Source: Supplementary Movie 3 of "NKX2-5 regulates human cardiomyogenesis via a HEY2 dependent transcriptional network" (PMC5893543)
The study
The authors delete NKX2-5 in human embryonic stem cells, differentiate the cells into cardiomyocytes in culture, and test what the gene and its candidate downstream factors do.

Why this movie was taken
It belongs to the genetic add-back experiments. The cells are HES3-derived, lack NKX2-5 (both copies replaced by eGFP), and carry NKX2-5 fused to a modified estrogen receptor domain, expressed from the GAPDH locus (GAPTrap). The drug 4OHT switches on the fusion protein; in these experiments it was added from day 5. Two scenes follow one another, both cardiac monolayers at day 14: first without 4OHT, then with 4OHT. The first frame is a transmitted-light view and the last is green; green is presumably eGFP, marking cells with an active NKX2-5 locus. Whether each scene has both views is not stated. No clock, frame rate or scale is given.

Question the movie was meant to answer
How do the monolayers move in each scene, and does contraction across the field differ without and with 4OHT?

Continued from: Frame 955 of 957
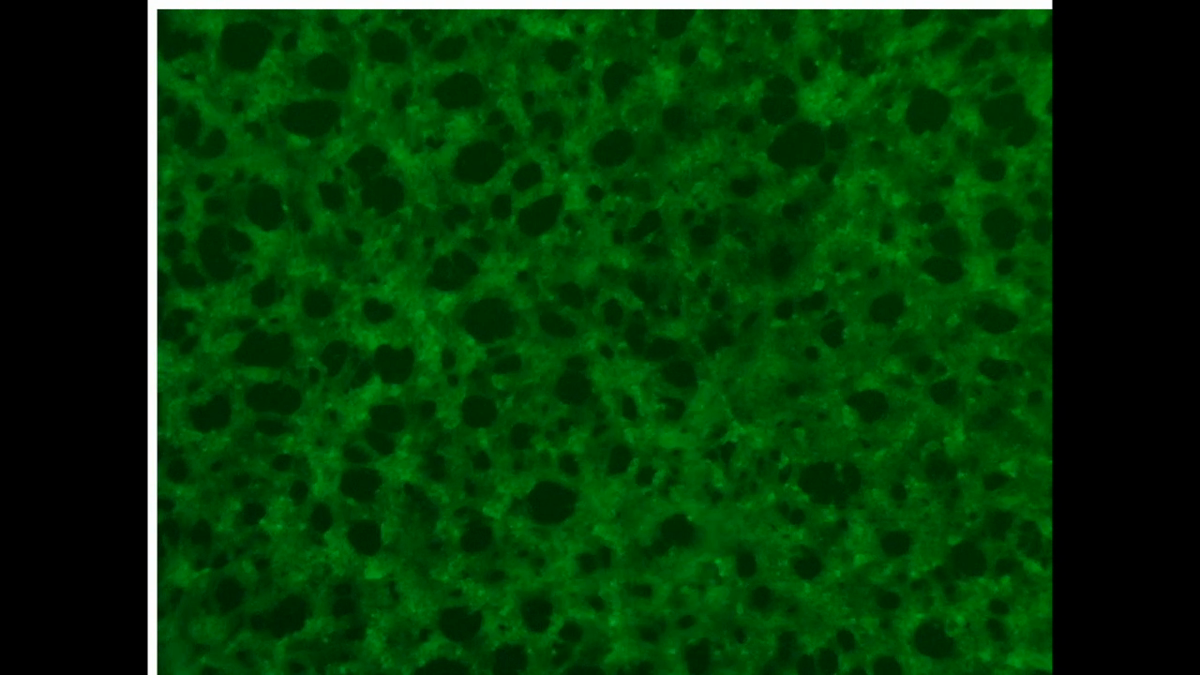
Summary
Cardiomyocytes beat when excitation releases calcium and sarcomeres shorten. Gap junctions relay the excitation, while adhesive junctions transmit the force. NKX2-5 supports the gene programme behind this machinery. These cells lack it, but carry a fusion protein that 4OHT should free to act.

Without 4OHT, the cells formed a dense, gap-pitted sheet that beat weakly and out of step, in transmitted light (frames 103–359) and in eGFP (361–487). Tissue moved only about 0.2% of the field's width, once every 30 frames or so, in short wavefronts running in several directions. The eGFP filled most of the layer, so cells had entered the cardiac programme and were using the NKX2-5 locus. A title filled roughly frames 489–605.

With 4OHT, a similar sheet appeared by frame 607. Across 607–919, long curved fronts of shortening crossed it every 42 frames or so, spreading outward from one corner, and gaps shifted about 0.7% of the field's width and recoiled. In eGFP (921–955), gaps in the eGFP-positive layer moved in the same way. Restored NKX2-5 activity therefore probably enabled committed cardiac cells to generate more force and to relay excitation in order. Which step was rescued remains unknown.

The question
The movie answers the question clearly for these two fields, but only partly as a test of cause. Without 4OHT, the monolayer was not still: patches beat at a shared rate but different phases, with small, broken waves that repeated from beat to beat (frames 103–487).

With 4OHT, contraction travelled across the field as repeated, ordered waves with three to four times the movement, so distant regions moved in sequence rather than all at once (frames 607–919). Gap movement in the eGFP view (921–955) confirms real tissue deformation. The authors describe their companion movie of NKX2-5-null cells as showing asynchronous contraction, which the untreated sheet resembles. Another group also found reduced contraction and altered connexins in NKX2-5-null human cardiac cells (PMC10487652). With one field per condition, no time scale and no drug-only control, the movie cannot exclude culture differences or drug effects, or give true beat rate or speed.

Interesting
First, the untreated waves broke or curled around nearly fixed points, while treated waves shared one source, with successive fronts about half a field apart. Loss of NKX2-5 may therefore disrupt the route of excitation as well as the force, and slow conduction, rapid firing or re-entry may persist after rescue. I am fairly confident of the two patterns, but not of their cause. Calibrated voltage or calcium mapping over a wider area, with connexin staining, would measure speed and locate breaks and sources.

Second, eGFP filled both sheets to a similar extent, so cells kept using the NKX2-5 locus with little or no working NKX2-5 protein. Commitment may therefore be separable from contractile maturation. I am moderately confident, since eGFP is long-lived. Flow cytometry for eGFP and troponin T, with nascent-transcript measurements, would test this.

Third, the treated sheet beat less often than the untreated one, about 42 against 30 frames per cycle, if both scenes play at the same speed. Restored NKX2-5 could suppress pacemaker-like activity, small re-entry circuits could drive the untreated sheet faster, or 4OHT itself could slow the beat, as it did in muscular dystrophy heart cells (PMC8933505). This is a guess; null cells without the fusion given 4OHT, with electrical recording, would test it.

